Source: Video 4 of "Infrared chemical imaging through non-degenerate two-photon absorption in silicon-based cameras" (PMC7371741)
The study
The authors form mid-infrared (MIR) images on a standard silicon CCD camera. MIR light passes through the sample and meets a separate near-infrared pump beam on the chip, where the two are absorbed together. They test this on polymers, oil, a bee wing and nematodes.

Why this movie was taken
It is a test on a biological sample. C. elegans (strain not given) were placed in phosphate-buffered saline made with D2O, between two CaF2 windows 50 µm apart. No dye or label is used. The text gives 3381 nm (2958 cm-1), with contrast from absorption by protein methyl stretching plus refraction. Single panel; orange brightness presumably shows detected MIR signal, and the bright area is the beam. Magnification ×2; text gives 100 ms exposure plus 100 ms readout, about 5 frames per second. No clock or scale bar.

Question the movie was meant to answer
What can be seen of nematodes, and of any movement, under MIR illumination with this camera?

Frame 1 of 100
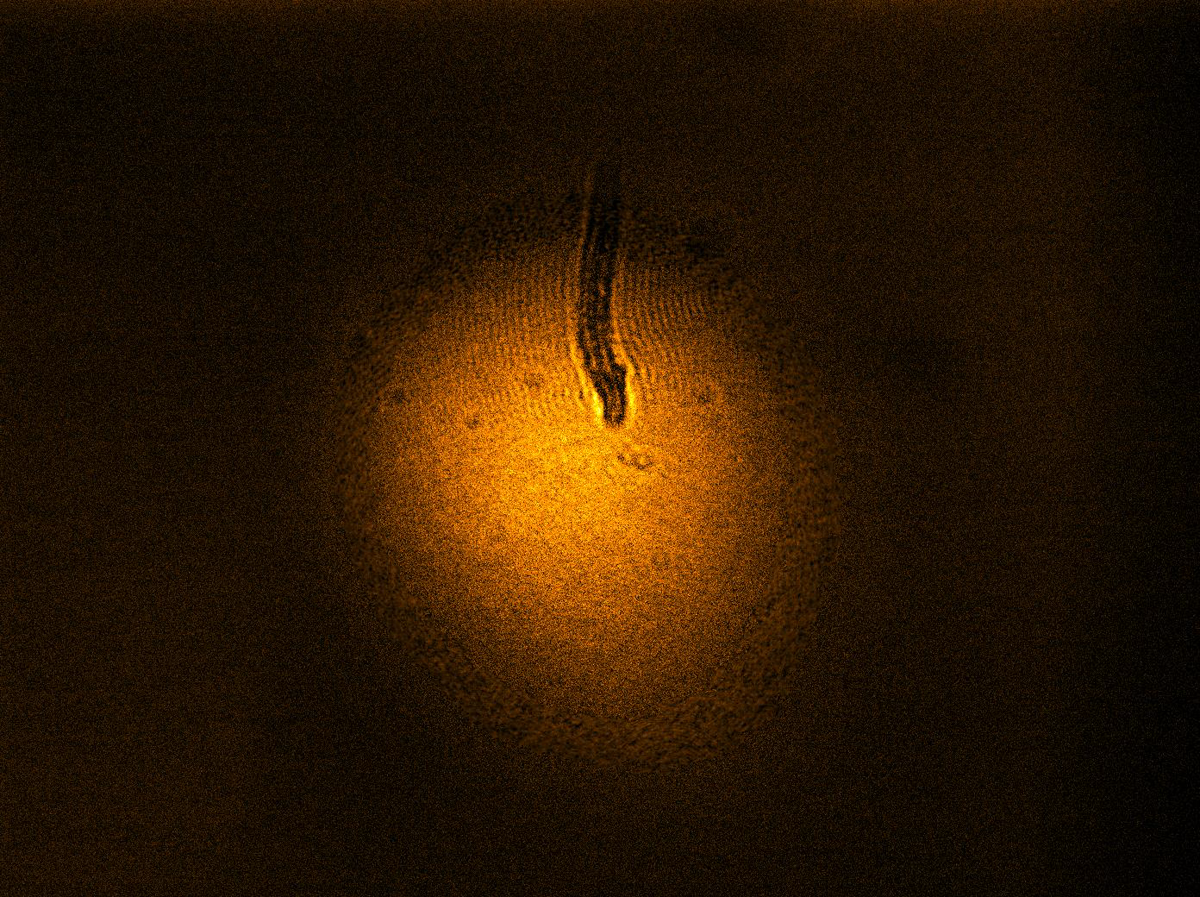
A nematode, *C. elegans*, lies straight and nearly whole within the mid-infrared beam, one end in the bright centre and the other fading into the dim rim. The worm is a pressurised tube: a collagen cuticle encloses body-wall muscle in four lengthwise strips, with the pharynx, gut and gonad inside. Motor neurons contract dorsal muscle while relaxing the opposite ventral muscle, and the internal pressure and elastic cuticle turn this into bends that travel along the body. In free liquid, adults usually thrash about once or twice a second, but the 50 µm gap, close to an adult's width, may restrict this one.

Its protein, and probably its lipid, absorbs at the C–H stretch, whereas D2O moves the water absorption away from this band, so the body stands dark against transmitting buffer. Refraction contributes the bright margins and fringes, so the inner lengthwise bands cannot be safely assigned to organs.

The worm now holds only a shallow bend just behind its well-lit tip. That end narrows to a rounded tip rather than a fine whip, but the image is too coarse to say whether it is head or tail. One frame cannot separate active muscle from a resting posture; the coming frames test whether the bend changes.

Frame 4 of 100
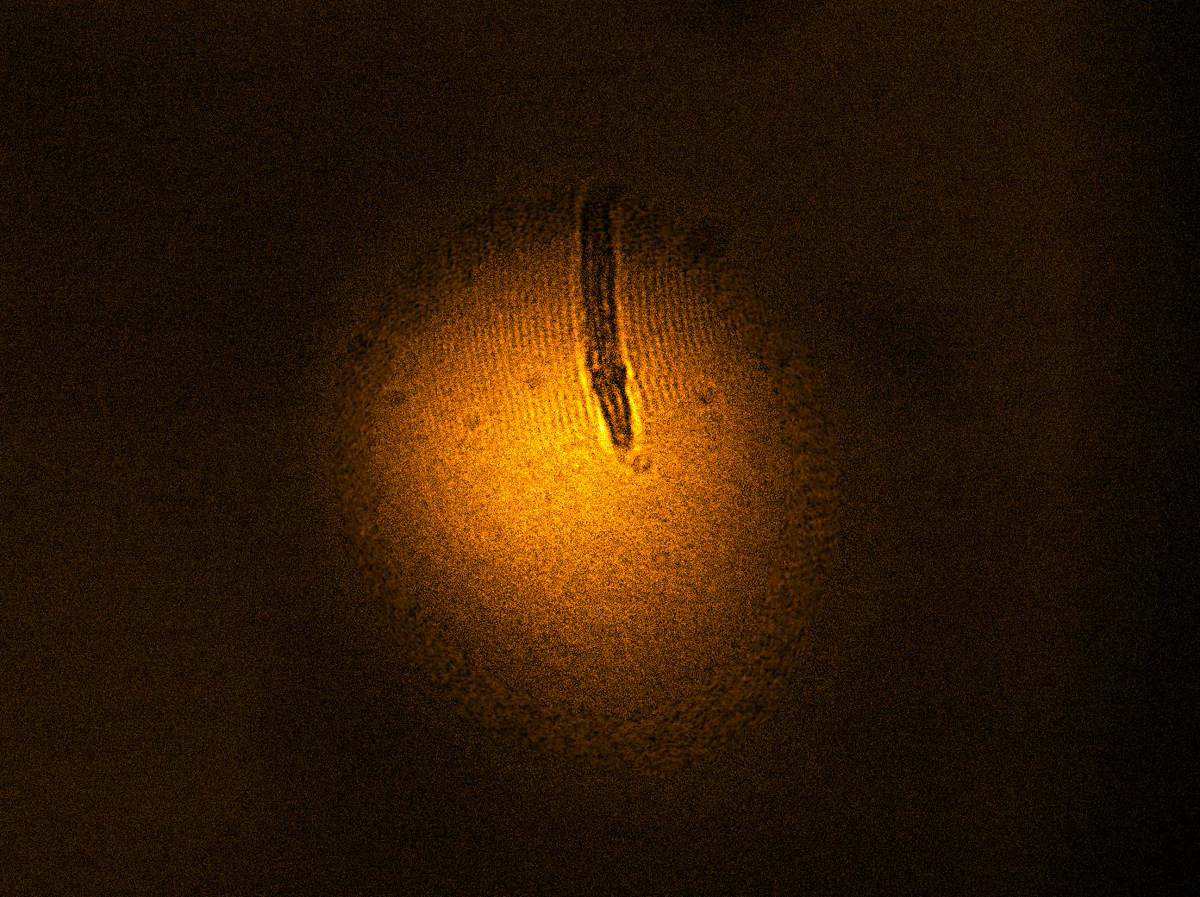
The worm slides tip-first into the buffer over about 0.6 s, its whole body moving by a little under one body width while it eases the shallow bend behind the leading tip. Both ends shift by nearly the same amount, so the animal travels rather than stretches. A loose particle just ahead of the tip moves only about a seventh as far, so the buffer there is not carrying the worm at this speed.

The likely cause of the straightening is easing of muscle tension on the inner side of the bend, with opposing muscle or elastic cuticle recoil helping; these images cannot separate the two. The dark, thickened spot behind the tip stays in place as the body passes it, so it is an object on the chamber or in the light path, not part of the worm.

At the other end, in the dim rim, the body is just beginning to flex to one side. No bend large enough to explain the advance is visible yet, so what drives it is unclear. Leading with this end fits a head, though worms also reverse.

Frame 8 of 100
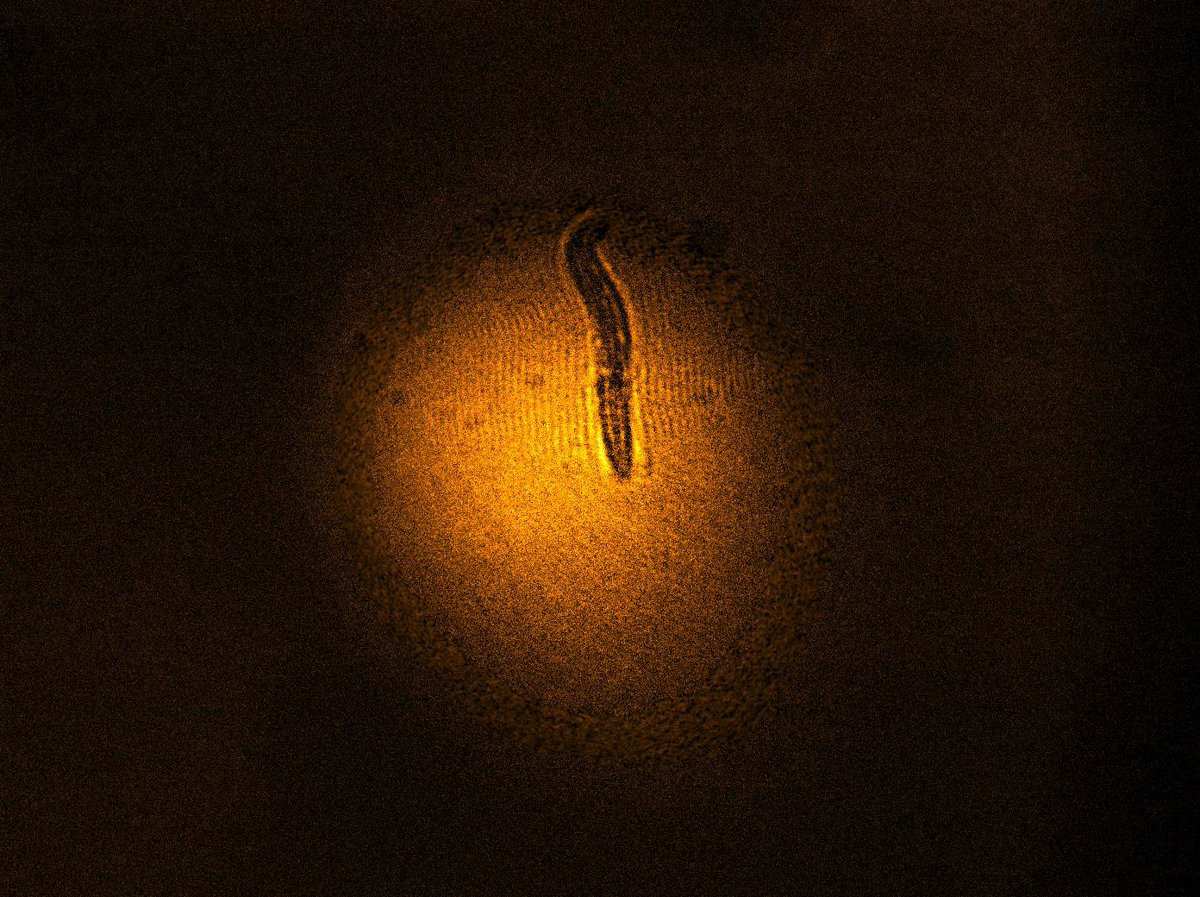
The worm bends its rear end sharply to one side and sets up an opposite bend at mid-body, while the whole animal keeps sliding tip-first by about one body width. The rear flexion is strongest at about 0.6 s and by 0.8 s has begun to move inward along the body; the leading tip meanwhile flexes to one side and swings back within about 0.4 s. Because neighbouring segments hold opposite curvatures, elastic recoil alone explains this poorly. Dorsal muscle is probably active at one level and ventral muscle at another, under local motor-neuron and stretch feedback.

The large bend begins at the trailing end, not the leading one. A wave starting there and running toward the leading tip would push the worm back the way it came, yet it keeps advancing. The slide is therefore hard to credit to these bends: it could be left over from a stroke before the recording, or a drift of the body itself. Bulk flow is unlikely, because the loose particle once just ahead of the tip has moved only a small fraction as far and now lies beside it.

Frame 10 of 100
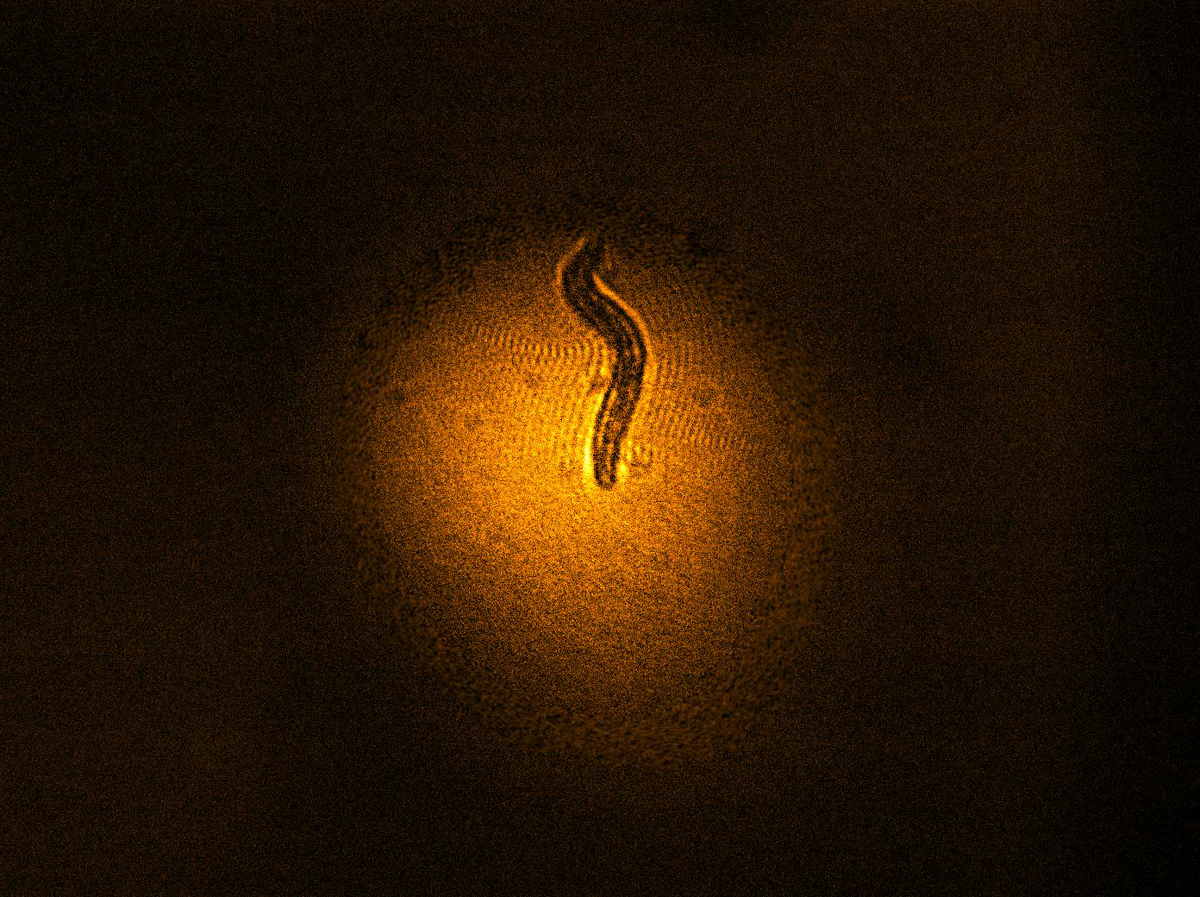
The worm deepens its S-shape over about 0.4 s, probably by contracting muscle on the inner side of each bend while the opposing muscle relaxes. The tip swings toward the concave side of the nearer bend, mostly in the first 0.2 s, and advances only slightly. The mid-body bend steepens most, and both bends stay at almost the same places along the body, so curvature grows in place more clearly than it travels. That fits the build-up phase of an undulation.

As the body swings aside, a small particle emerges in the buffer near its inner margin, while the larger dark spot remains hidden beneath the body. The loose particle beside the tip stays nearly put, so flow is an unlikely cause. More of the tip's path is now sideways than forward, so the deepening S has yet to produce clear thrust.

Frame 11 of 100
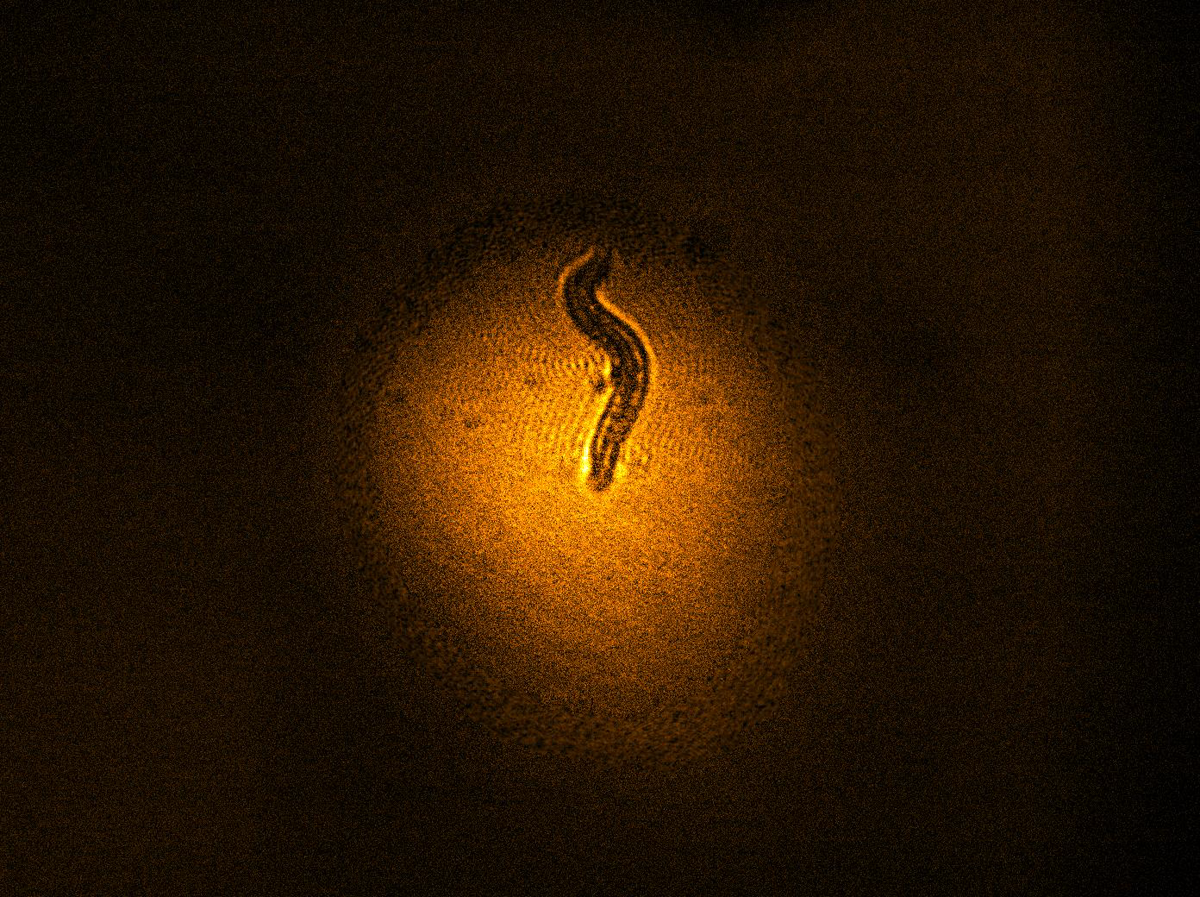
The worm carries both bends of its S slightly toward the leading tip within about 0.2 s, while the tip swings a little further toward the concave side of the nearer bend and hardly advances. The small particle beside the body stays put, so the body is reshaping rather than drifting.

The stretch between nearer bend and tip looks shorter. Contraction is probably passing from the rear toward this end, as neighbouring muscle on the same side is recruited. In *C. elegans*, bends run head to tail in forward movement and tail to head in reversal [PMC5780044], so if the leading tip is the head, the shift suggests a reversal starting; if it is the tail, forward movement toward the rear end. The rear end is also still drawing in, which crowds the bends together. One interval cannot separate these, but thrust from the leading end is now less convincing.

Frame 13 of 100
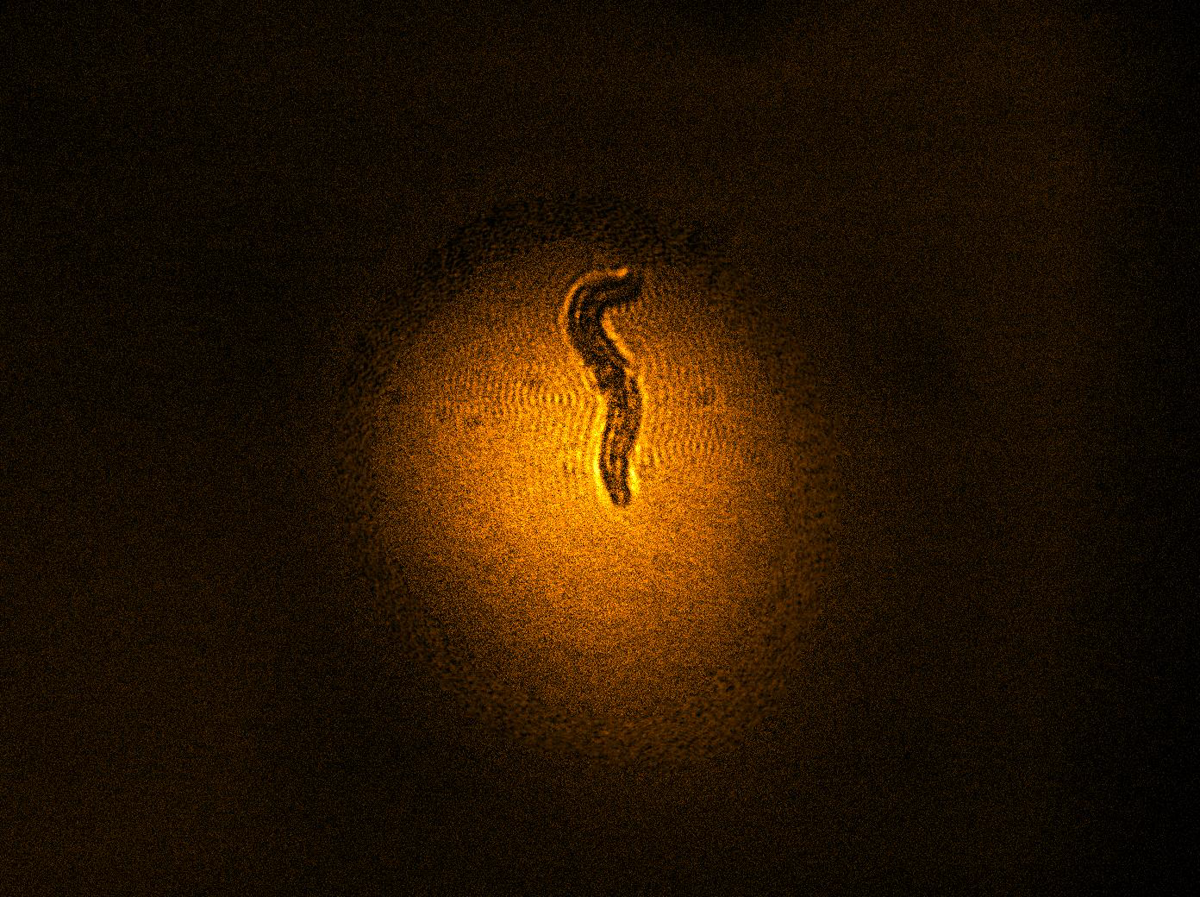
The worm passes both bends of its S further toward the leading tip, as the tip swings to the opposite side and edges a little deeper into the buffer, mostly in the last 0.2 s. A faint reverse curve appears at the tip ahead of the nearer bend. Muscle on the inner side of that bend has probably begun to relax at one level and contract at the next one along, though recoil may contribute.

Further back, the rear bend tightens slightly and the rear end swings sharply sideways and is drawn in by nearly a body width. Both bends have moved along the body by about half a body width, so they travel rather than being carried with the tip.

A wave running this way should drive the worm back toward its rear end, yet the tip edges forward and the rear follows. The bends are therefore probably slipping in the buffer, and the slow advance may have another cause.

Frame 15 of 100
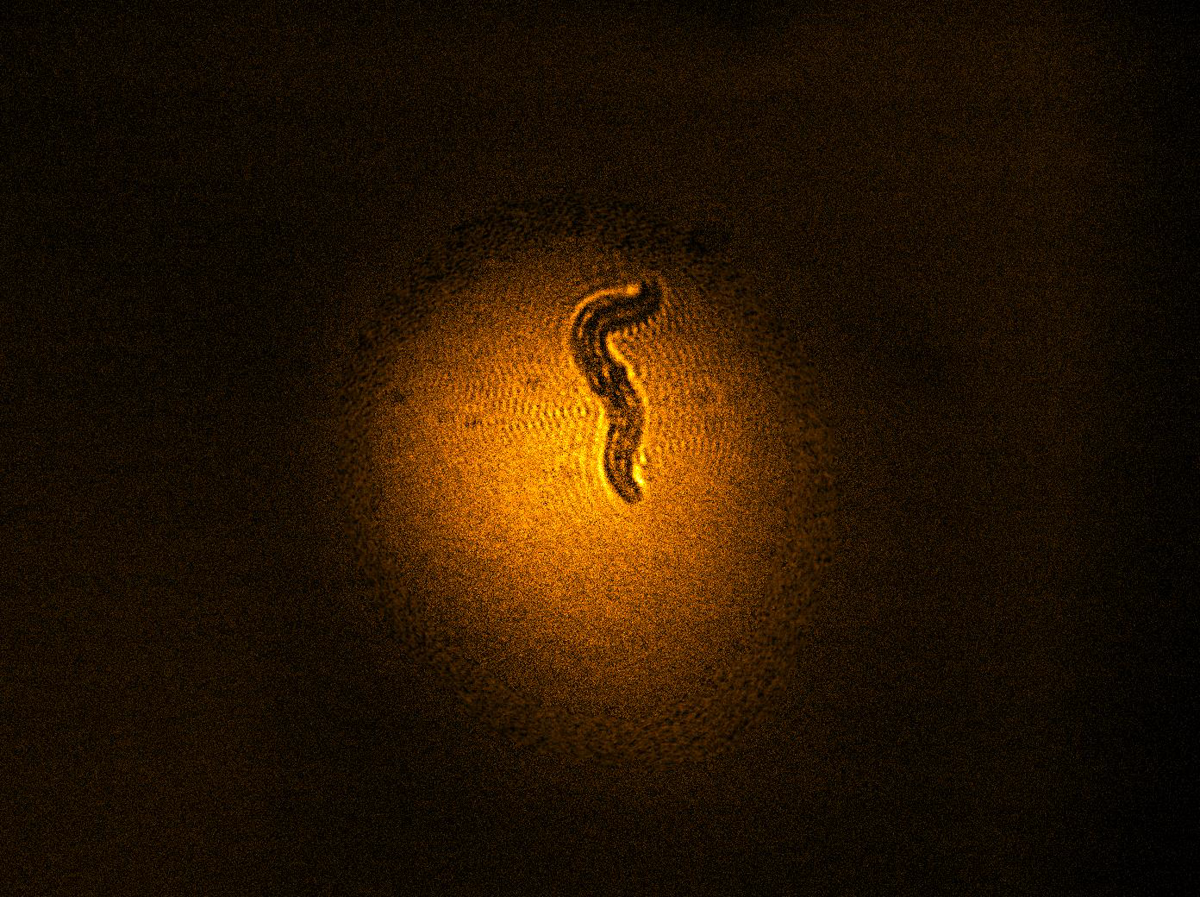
The worm starts a new bend at its rear end, opposite to the one before it, while the older bends move on toward the leading tip. The rear tip curls over within about 0.4 s, and behind it the large bend shifts along the body by about half a body width. This is the alternation expected of undulation: muscle on one side of the rear end has probably relaxed as the opposite strip took over.

At the leading tip, the slight reverse curve deepens, mostly in the last 0.2 s, and swings the tip to the side while it hardly advances. At nearly constant length, a body that bends more brings its ends closer, so part of the change is gathering without net thrust.

Bends that begin at the rear end and run toward the leading tip point to that rear end as the origin of the wave. It would be the head in forward movement or the tail in reversal; neither is settled.

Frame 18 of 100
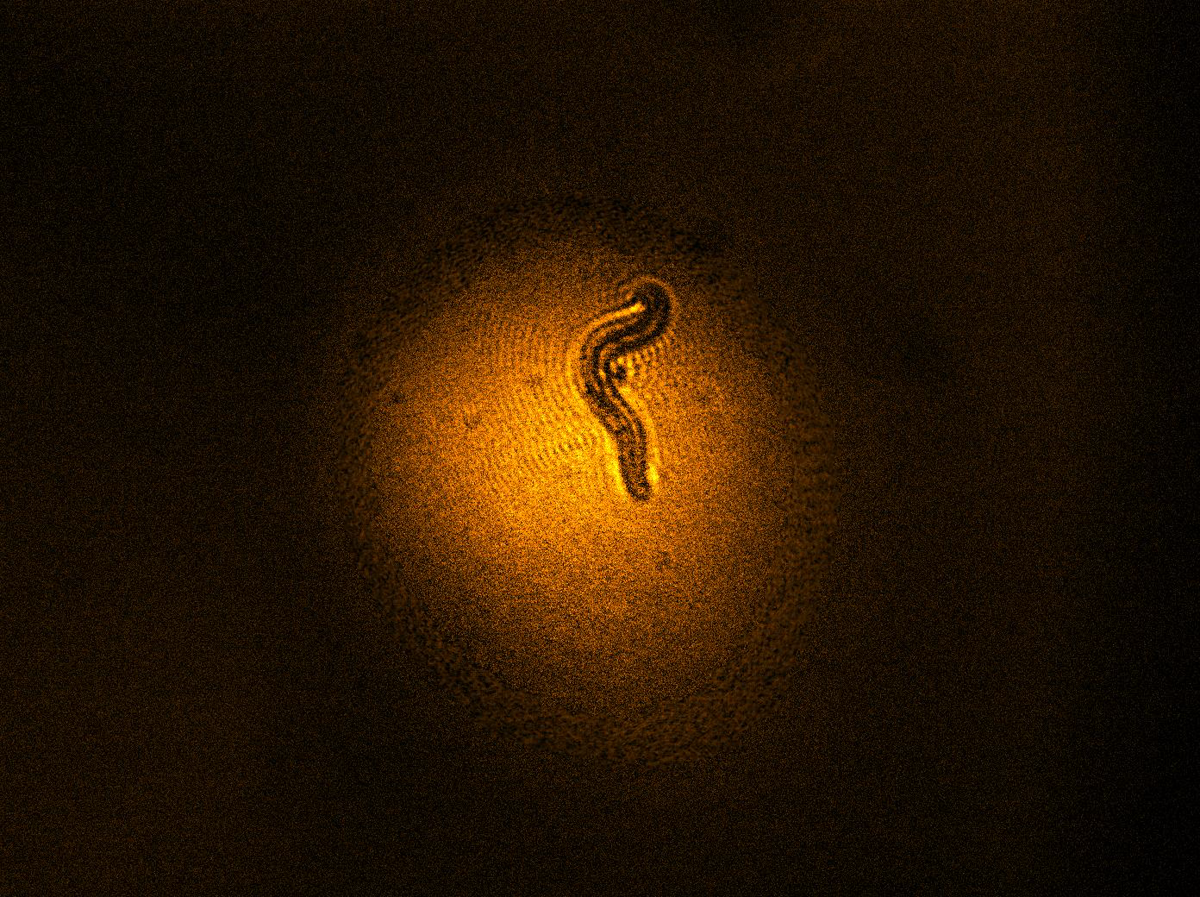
The worm now clearly sends bending waves from its rear end toward the leading tip. Over about 0.6 s, the large bend shifts by about one and a half body widths along the body and the opposite bend ahead of it by about one, while the tip stays nearly in place and the slight curve there runs off the end. Meanwhile the rear curls into a tighter counter-bend. Muscle contraction is probably being handed from segment to segment, helped by stretch feedback between neighbouring motor neurons.

Simple gathering fits less well, because it should not erase the curve at the tip. The wave direction means this tip is either a tail during forward movement or a head during reversal. The tip has not retreated, so the body is probably slipping.

The rear end has started two opposite bends about 2 s apart, so a full cycle should take roughly 4 s, far slower than free swimming and possibly reflecting confinement. The dark spot appears beside the body, exactly where it was before the worm crossed it, so it is fixed to the chamber and says little about flow.

